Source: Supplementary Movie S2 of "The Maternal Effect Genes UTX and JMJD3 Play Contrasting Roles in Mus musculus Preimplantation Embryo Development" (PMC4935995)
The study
The authors inject siRNAs against UTX and/or JMJD3, two enzymes that remove the histone mark H3K27me3, into mouse MII oocytes. They activate the oocytes without sperm (parthenogenesis) and test what the knockdowns do to preimplantation development.

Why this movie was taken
It follows live embryos from OG2 oocytes, which carry an Oct4-GFP transgene. The oocytes received siRNA-JMJD3; a companion movie shows control siRNA. The treatment is assigned from the file number and the supplement text, as no label is visible in the frames provided. Green is GFP driven by the Oct4 (Pou5f1) promoter, a pluripotency marker used here to judge embryo quality; grey is transmitted light. Single panel, Nikon inverted microscope with an A1R confocal system, 488 nm excitation. Observation began at the morula stage. The related figure shows selected images at 10-min intervals; the movie's own frame interval and scale are not stated.

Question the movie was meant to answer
How do Oct4-GFP signal and embryo appearance behave over time after JMJD3 siRNA injection, for comparison with control siRNA?

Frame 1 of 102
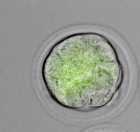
A parthenogenetic mouse embryo has compacted into a morula: its blastomeres are pressed so tightly together that few borders can be made out, and shallow notches in the outline hint at individual outer cells. The zona pellucida still encloses it. No definite cavity is visible, but one flank is nearly free of GFP and ends in a slight, thin-walled bulge, so a first pocket of fluid there cannot be excluded. In normal mouse embryos, E-cadherin adhesion and cortical contractility drive compaction. The outer cells then polarise, seal with tight junctions and become trophectoderm, pumping sodium so that water follows and opens the blastocoel. Inner cells form the inner cell mass, where Oct4 later becomes concentrated.

The Oct4 promoter is already active, since GFP fills about four-fifths of the embryo's outline. The signal is grainy and stronger centrally than at the rim, but the greater depth of tissue there could explain this, so it is not evidence of lineage restriction. GFP is also long-lived, so it reports accumulated promoter output and would lag behind any shutdown.

JMJD3 siRNA, given in the oocyte, should limit removal of the repressive mark H3K27me3 from developmental genes. The embryo has nevertheless reached compaction with the reporter on. The movie now tests whether it can cavitate and how its Oct4-GFP changes, to be judged against control siRNA embryos.

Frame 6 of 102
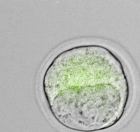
The embryo has cavitated and is now an early blastocyst. Fluid collected on one side, first under a thin bulging wall, and the cavity then widened until it took up nearly half the embryo, growing more slowly toward the end. The remaining cells are now stacked at the opposite pole, with a sharp, gently arched border facing the cavity. The outline has rounded and filled more of the perivitelline space, as expected if trapped fluid is stretching the outer cells. The dim region seen earlier on this side may already have been early fluid.

Holding this fluid implies that the trophectoderm is sealed and is probably pumping sodium, so JMJD3 siRNA has not blocked cavitation here, though the extent of knockdown is unknown.

Oct4-GFP is strongest in the cell mass beside the cavity and weak over the cavity itself. Inner cell mass cells probably contribute, but thicker tissue there would also look brighter, so this does not yet show Oct4 restriction.

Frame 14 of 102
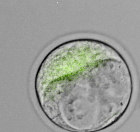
The blastocyst is expanding as fluid accumulates faster than it leaks. The embryo has grown more than a tenth wider, its flattened flanks have rounded out, and it now fills the perivitelline space and presses on the zona, which has widened slightly. The cavity occupies more than half the embryo and has pushed the remaining cells into a thinner, tilted cap. The tilt could come from uneven cavity growth or from the embryo turning inside the zona. With no collapse seen in this interval, the trophectoderm seal is holding under rising pressure after JMJD3 siRNA.

Pale curved outlines now cross the cavity, probably borders of stretched mural trophectoderm cells seen face-on, though partitions between fluid pockets are possible.

Oct4-GFP remains in the cap, strongest near its cavity face, and has mostly cleared from over the cavity. This fits signal concentrating in the inner cell mass, but thinning of the cavity wall would also dim it, so the promoter need not have shut off there.

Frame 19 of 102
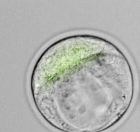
The blastocyst keeps expanding, so trophectoderm pumping probably still outpaces leakage. The embryo grows steadily to about 5% wider with no collapse in between, roughly a sixth more volume if it is near spherical. The zona, already in contact, is pushed outward with it and looks slightly thinner, as expected for an elastic shell under load. The cavity face of the cell cap has moved toward the zona, leaving a thinner, flatter cap, probably because cells are spreading against it.

The large curved outline over the cavity widens by close to half, far more than the embryo, while the round inclusions inside it keep their arrangement but move apart. This fits a mural trophectoderm cell being stretched thin, but an enlarging fluid compartment would also explain it.

Oct4-GFP stays in the cap, and its brightness changes no more than the flicker between frames. JMJD3 siRNA has therefore not visibly impaired expansion or reduced reporter signal so far.

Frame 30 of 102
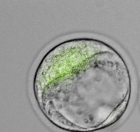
Expansion has given way to stepwise fluid loss. The blastocyst first widens by a further 3%, then loses about 2-3% of its width in each of three separate single-frame drops, with little or no refilling between them. It finishes about 5% narrower than it began the interval and 7-8% below its peak, or roughly a fifth less volume than at the peak if near spherical. The zona recoils with it and looks thicker again, so the embryo remains in contact. Brief leaks through trophectoderm junctions, perhaps when a cell divides or contracts, fit abrupt steps better than slower pumping alone; mouse blastocysts commonly pulse this way, so it need not be a JMJD3 effect.

Opposite the cap, granular wedges now line the cavity with a sharp inner edge, probably mural cells thickening or rotating into profile. The border nearest the far wall shifted outward and faded before the last drop, while the round inclusions drifted along the wall, suggesting rearrangement or rotation of mural cells, though merging fluid pockets remain possible.

Oct4-GFP persists in the cap. It looks stronger now, but dimmer transmitted light exaggerates it and the cap is being allowed to thicken, so higher promoter activity cannot be inferred.

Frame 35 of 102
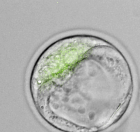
The blastocyst is refilling: it widens by about 1% at every frame step, regaining the roughly 5% of width it had lost since expansion was interrupted, though not yet its peak size. Prompt, steady recovery means the trophectoderm still seals and probably still pumps sodium, so the earlier shrinkage looks like small, reversible pulses rather than failing integrity after JMJD3 siRNA. The zona is pushed outward and thins again.

The granular wedge beside the far wall flattens as the cavity fills, supporting the idea that mural cells thicken when tension falls and thin when it returns. The opposite wedge stays thick with a rounded inner corner, so uneven cell arrangement or slight rotation must contribute too.

The cap remains coherent, and a round pale area within it becomes clearer, perhaps a cell or nucleus coming into focus. A low-GFP bulge at its cavity face is distinct only at the end; it could be a rounded surface cell, but its identity is unknown. Oct4-GFP persists in the cap with no change beyond flicker.

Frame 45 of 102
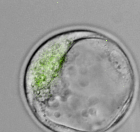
The blastocyst has gone beyond refilling into net expansion, widening by about 7-8%, or roughly a quarter more volume if near spherical. The rise is steady apart from a dip of about 1% midway, perhaps a minor leak. The zona thins as it is pushed outward. The trophectoderm is therefore still sealed and probably pumping, so JMJD3 siRNA has not caused lasting collapse here.

Mural cells are being stretched thin. The wedge that stayed thick earlier loses its stepped inner corner, and the opposite one flattens too, which strengthens the tension explanation.

The cap shifts around the wall and becomes more compact, its trailing end tapering into a thin epithelial sheet. The flattened far wall stays put, arguing against whole-embryo rotation alone; cap cells probably rearrange as their attached wall stretches.

A rounded cell outline appears on the zona side midway and is then lost, perhaps mitotic rounding or a focus change; no division is visible. Granular, low-GFP cells flank the cap, their identity unknown. Oct4-GFP persists in the cap without a clear gain or loss.

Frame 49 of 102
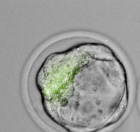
The blastocyst abruptly collapses. It holds full size through most of the interval, then within a single frame step narrows by about 18%, roughly 45% less volume if near spherical. Slower pumping alone would hardly drain it so fast, so the trophectoderm seal has probably given way at a junction, under tension or as a cell rounded or contracted. No rupture site is visible.

Just beforehand, granular cells at the cap's margin thicken and bulge into the cavity, possibly local retraction or rounding, but whether this triggered the leak is unknown.

The embryo pulls away from the zona around the cap, reopening perivitelline space. The zona thickens but recoils by only about 5%, so it keeps more than half of the stretch that expansion had given it. The cap's outer surface buckles into lobes and mural cells thicken, again supporting the tension explanation.

A sizeable cavity remains and Oct4-GFP persists in the cap, so cell death is not evident. Normal mouse blastocysts also collapse, so recovery and the control will show whether JMJD3 knockdown matters.

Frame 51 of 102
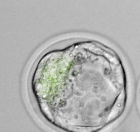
The blastocyst has begun to recover from its collapse. It widens by nearly 2% at each of the two frame steps, about 3-4% in all, and shifts toward the cap side. The perivitelline gap around the cap narrows by close to half, partly through that shift, while the zona hardly moves. The leak has therefore probably resealed at once, letting sodium-driven water uptake resume, so the collapse after JMJD3 siRNA did not end the trophectoderm's ability to hold fluid.

Recovery is uneven. The cap's outer lobes smooth out but its notch remains, and one mural wedge flattens along the wall. The opposite wedge stays thick with a sharper, straighter inner border, perhaps because those cells are still contracted or are seen in better profile.

Granular, rounded bodies become distinct along the cap's cavity face, mostly low in GFP. They could be rounded cells, blebs or dying cells; their fate is not yet visible.

Oct4-GFP persists in the cap but is weaker: compared with frames just before the collapse under equally bright transmitted light, its mean signal is down by roughly a quarter. That is too quick for loss of long-lived GFP through promoter shutdown; buckled cap cells lying in a different focal position are likelier.

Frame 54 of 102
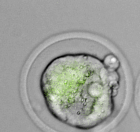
The blastocyst collapses a second time, and more completely. It first refills only a further 1-2%, then within one frame step narrows by more than a fifth, losing about half its volume if near spherical. The trophectoderm has probably reopened, so the resealing inferred earlier was only temporary. The zona stays wide with no breach in view, leaving a broad perivitelline space, so this is not hatching.

As tension is lost, mural cells shorten into a thick wall around a small remnant cavity, in which a clear, low-GFP sphere of about cell size now lies. Opposite the cap, several rounded bodies protrude outside the embryo; they may be blebs, fragments or extruded cells. They mark a possible leak site, but could equally result from the contraction. A granular body beside the cap acquired a clear, round border just before collapse, perhaps a rounding or dying cell.

Oct4-GFP spreads beyond the cap into the thickened mural wall, where almost none was detectable while that wall was thin. New GFP could not accumulate in one frame step, so mural cells probably already carried weak GFP that thinning had hidden, although scatter from the contracted cap may add to it. Whether JMJD3 siRNA contributes to the collapse needs the control.

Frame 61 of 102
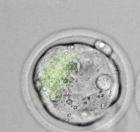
The blastocyst recovers from its second collapse, so the trophectoderm has probably resealed and resumed pumping. It starts refilling at the first step and, apart from a brief pause, widens to about 15% above its collapsed size, adding roughly half to its volume, without another drop. The zona hardly changes while the perivitelline gap narrows, so refilling is not yet stretching the shell. Repeated leakage after JMJD3 siRNA still looks reversible.

As the cavity reopens, the thick mural wall thins and the arch bordering the cavity beside the cap disappears, as expected if contracted cells spread or fluid pockets merge. A low-GFP, cell-sized sphere stays near the mural wall as the cap recedes. It is probably a rounded cell held there rather than by the cap; it does not fragment, and its identity is unknown.

The outside bodies flatten between embryo and zona, and the smaller ones fade from view. They could have been squashed there before collapse, perhaps including a polar body, which weakens their value as markers of the leak.

Oct4-GFP persists in the cap; its apparent strength varies with transmitted light. The faint signal in the mural wall weakens as that wall thins, supporting thickness rather than a change in expression as the reason it appeared.

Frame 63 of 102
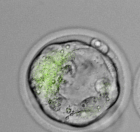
The blastocyst keeps refilling after its second collapse, widening over both steps by about 3-4%, or roughly a tenth more volume if near spherical. The trophectoderm is therefore probably still sealed and pumping after JMJD3 siRNA. The zona hardly changes size while the perivitelline gap narrows, so the embryo is reclaiming space within an already stretched shell.

The mural wall is spreading unevenly. It is a thin sheet along one flank, but near the cap's trailing end granular lobes now bulge into the cavity with sharp borders, perhaps thick cells not yet flattened, although a focus shift could also sharpen them. Faint Oct4-GFP still marks the thicker stretch of mural wall. The low-GFP sphere loses its clear edge on the mural side, where granular material appears over it. It may be respreading into the wall, or another cell may be overlapping it.

On the cap's cavity face, a clear, curved rim widens around a granular body, perhaps a rounded cell, a bleb or a dying cell. Oct4-GFP persists in the cap, but dimmer transmitted light exaggerates its apparent gain.

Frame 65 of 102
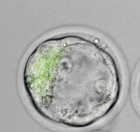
The blastocyst continues to refill after its second collapse, widening by about 5-6% with no drop, or roughly a sixth more volume if near spherical, though a focus shift at the last step may inflate the figure. The trophectoderm therefore still holds fluid and is probably pumping sodium after JMJD3 siRNA. The zona stays the same size as the perivitelline gap narrows, most clearly around the cap, so the embryo has not yet begun to stretch its shell again.

The granular mural lobes flatten first, and their sharp cavity borders then largely disappear, supporting the view that contracted cells are respreading as tension returns. The focus shift contributes at the end, when the bodies outside the embryo also lose their outlines, so the extent of spreading is uncertain.

The low-GFP sphere regains a nearly complete edge before blurring with that shift. This weakens my earlier suggestion that it was respreading into the wall; overlap or focus is likelier. The cap thins slightly and keeps its Oct4-GFP; its paler look under brighter transmitted light does not show promoter shutdown.

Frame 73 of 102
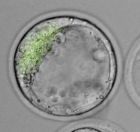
The blastocyst completes its recovery from the second collapse and again fills the zona. It widens by about 9-11%, roughly a third more volume if near spherical, with no drop and at a nearly constant pace. The zona's outer size hardly changes until contact is regained and then starts to widen, by about 2% over the last steps, so fluid uptake first reclaims the perivitelline space and only then loads the shell. After JMJD3 siRNA, the trophectoderm can therefore still reseal, and probably pump, after two large leaks.

Dents in the outer surface smooth out and the mural wall thins, as expected when contracted cells respread under returning pressure. The cap's trailing end and the low-GFP sphere move apart around the mural wall, in opposite directions. Whole-embryo rotation cannot explain that; the wall between them has probably stretched. Midway the sphere briefly shows as a compact granular cluster before its pale outline returns, which fits a rounded, granular cell seen at another focal level.

The cap flattens into a smoother crescent but stays coherent, with the clear-rimmed granular body still at its cavity face. Oct4-GFP persists there without a clear trend. Faint signal along the mural wall disappears as the wall thins, so promoter silencing is not shown.

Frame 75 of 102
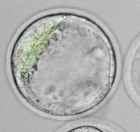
The blastocyst has moved from reclaiming space to stretching its shell again. It widens by about 2% across both steps, or roughly 6-7% more volume if near spherical, and the zona now widens almost equally, whereas it barely changed during refilling. After JMJD3 siRNA, the resealed trophectoderm is therefore holding enough pressure to load the zona, probably through continued sodium-driven water uptake.

The arched inner border joining the cap to the neighbouring mural wall stays clear at first, then gives way to a faint granular margin, leaving the cap's end as a narrower wedge. Cells there may be flattening under tension, but the low-GFP sphere also loses its sharp edge, so a focus change or slight tilt could contribute. The clear-rimmed granular body remains intact on the cap's cavity face, with no sign of division or fragmentation.

Oct4-GFP persists in the coherent cap; brighter transmitted light makes it look paler, so a fall in promoter activity cannot be inferred.

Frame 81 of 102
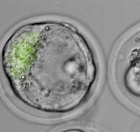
The blastocyst collapses a third time. It first widens by a further 4-5%, stretching the zona with it, then within one frame step narrows by about 16%, roughly 40% less volume if near spherical. A leak opening near peak tension again fits better than failed pumping, although no break is visible. The zona recoils by about 5% and thickens, as expected for a loaded elastic shell. Space now opens mainly around the mural side, while the cap stays close to the zona, unlike in the first collapse.

Before the drop, a thin border stretched from the cap's trailing edge toward the mural wall. It probably belonged to a cell under tension, and granular material now replaces it. Two refractile spheres also became distinct beside the mural wall; rounding cells, fluid vesicles or a focus change could explain them.

The mural wall thickens and buckles. The cap shortens and bulges, so its stronger-looking Oct4-GFP may reflect thicker tissue and dimmer transmitted light.

A neighbouring embryo at the edge of view holds only a rounded cell and a dark granular clump in a largely empty zona, without clear GFP, so it has probably arrested or degenerated. Repeated collapse could reflect JMJD3 loss, but only the control can tell.

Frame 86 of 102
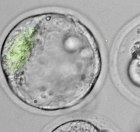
The blastocyst recovers from its third collapse, so the trophectoderm has probably resealed and resumed pumping. It widens by about 7-9% overall, roughly a quarter more volume if near spherical, without another drop. The zona's outer size barely changes while the perivitelline gap nearly closes, so the embryo is again reclaiming space in an already stretched shell. After JMJD3 siRNA, leaks recur but each has so far been repaired.

As pressure returns, mural cells respread: dents in the outer wall smooth out, the wall thins, and the granular border joining it to the cap's trailing end fades. The cap flattens against the zona.

A large refractile sphere shifts steadily along the mural side while landmarks in the wall hardly move, so whole-embryo rotation cannot explain it. It may be attached to wall above or below focus, or loose in the cavity. A second rounded body becomes clearer beside it; its origin is unknown, and no division is visible.

Oct4-GFP persists in the cap, its paler look explained by brighter transmitted light and thinner tissue.

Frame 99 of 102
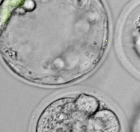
The blastocyst has completed recovery from its third collapse and expands again under tension. It widens steadily by about 12% before drifting partly out of view, roughly 40% more volume if near spherical, and no further collapse is seen. The zona is stretched outward by about 8% and thins modestly. The trophectoderm has therefore resealed and is probably still pumping sodium, so JMJD3 siRNA has not prevented repeated recovery in this embryo.

As pressure rises, mural cells flatten into a thin sheet and the cap becomes a smoother, thinner crescent with a sharp cavity border. Granular material stays at its trailing margin, perhaps debris or dying cells.

The large refractile sphere leaves the mural side, and a similar one then appears beside the cap's trailing margin. Later, a tapered refractile body and then a sphere sit on the cap's cavity face, with another sphere near the mural wall. This favours loose cells or vesicles moving within the cavity, but their identities cannot be matched and no division is visible.

Oct4-GFP persists in the visible cap, without a clear decline. A neighbouring embryo with no visible cavity or clear GFP reshapes repeatedly, its smooth mass giving way to changing lobes.

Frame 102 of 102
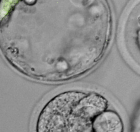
The expanded blastocyst holds its fluid to the end, with no fourth collapse. Its thin mural sheet and stretched zona move largely together, so this is mainly drift with slight rotation, and further expansion cannot be measured. One refractile sphere shifts toward the mural wall relative to nearby landmarks, supporting the idea that some bodies are loose in the cavity. Oct4-GFP persists in the visible part of the cap without a clear trend.

A neighbouring embryo, presumably also JMJD3 siRNA-treated, remains a granular mass with no visible cavity and no clear Oct4-GFP. Its protruding cell progressively flattens against the mass while an adjacent lobe becomes a distinct sphere, with no clear division. Changing cortical tension and adhesion could cause this in a delayed, arrested or degenerating embryo.

Outcomes therefore differ between embryos: JMJD3 siRNA did not prevent this blastocyst from cavitating, recovering from collapse or keeping reporter signal, but only control embryos and measured knockdown can reveal its effect.

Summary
Trophectoderm traps fluid, probably by pumping sodium behind tight junctions, and this pressure shapes the blastocyst against its own contractility and the elastic zona. The frame interval is not stated, so times are frame numbers. A compacted, GFP-positive morula (frame 1) had a clear cavity by frame 2 and was an early blastocyst by frame 6. It expanded until about frame 22, lost fluid in small steps to frame 30 and refilled. It then expanded further until an abrupt collapse at frame 49 (about 45% of its volume). A second, deeper collapse followed only limited refilling (frame 54), and a third followed renewed zona stretching (frame 81). Each large drop took a single frame step, which fits junctional leakage better than failed pumping, though no leak site was visible. Refilling was about as fast after the second and third collapses as during first expansion, roughly 7–8% of the starting morula volume per frame, so net fluid uptake did not tire. Oct4-GFP filled about four-fifths of the morula outline and then narrowed to the cell cap, where it persisted to frame 102. Faint GFP reappeared in the mural wall whenever it was thickest (frames 54–66), so part of the apparent restriction reflects a thin wall rather than silenced cells.

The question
After JMJD3 siRNA, the main embryo went from morula to large expanded blastocyst despite three collapses. Its GFP-positive area fell by about two-thirds as the cap became compact, but mean signal in the cap at matched transmitted light showed no lasting decline. The filmed control siRNA embryo did worse. It started with GFP in only one pocket, weaker on average, cavitated at about frame 25, lost that cavity at frame 30 and re-expanded by about frame 47. Its GFP-positive cells then rounded up and detached from frame 71, and their signal was gone by about frame 84. Transmitted-light steps coincide in the two movies, suggesting parallel imaging. This pair agrees with the authors' statement that GFP was enhanced by JMJD3 siRNA, but it is one embryo each: a neighbour of the control kept GFP, while two neighbours of the JMJD3 embryo lacked a visible cavity and clear GFP. The control also collapsed, so collapse is not specific to the knockdown. Whether the difference is caused by JMJD3 loss needs embryo counts and measured knockdown. Because GFP is long-lived, stable signal does not prove stable promoter activity.

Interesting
1. The second collapse followed the first after little refilling, at a width about 14% below the earlier peak. A fixed tension threshold is therefore unlikely to explain every leak; incompletely repaired junctions or local contraction may contribute. The timing is clear, the mechanism uncertain. Imaging ZO-1 and myosin reporters with a cavity tracer in control and knockdown embryos would test it.

2. The zona reached about 15% above its early width before the first collapse, recoiled 5–6% at once, and relaxed to about 5% above its early width by frame 70. After the third collapse it recoiled to the same size rather than a larger one. It may take a permanent set on first stretching and then behave more elastically. I am fairly confident of the retained stretch, less so of its cause. Micropipette pressure cycles on isolated zonae would measure it.

3. Refractile spheres, apparently low in GFP, changed position relative to wall landmarks late on (frames 86–102). They may be extruded cells or vesicles loose in the cavity. Movement is moderately certain, identity unknown. Three-dimensional imaging with membrane, nuclear and cell-death markers would distinguish these.

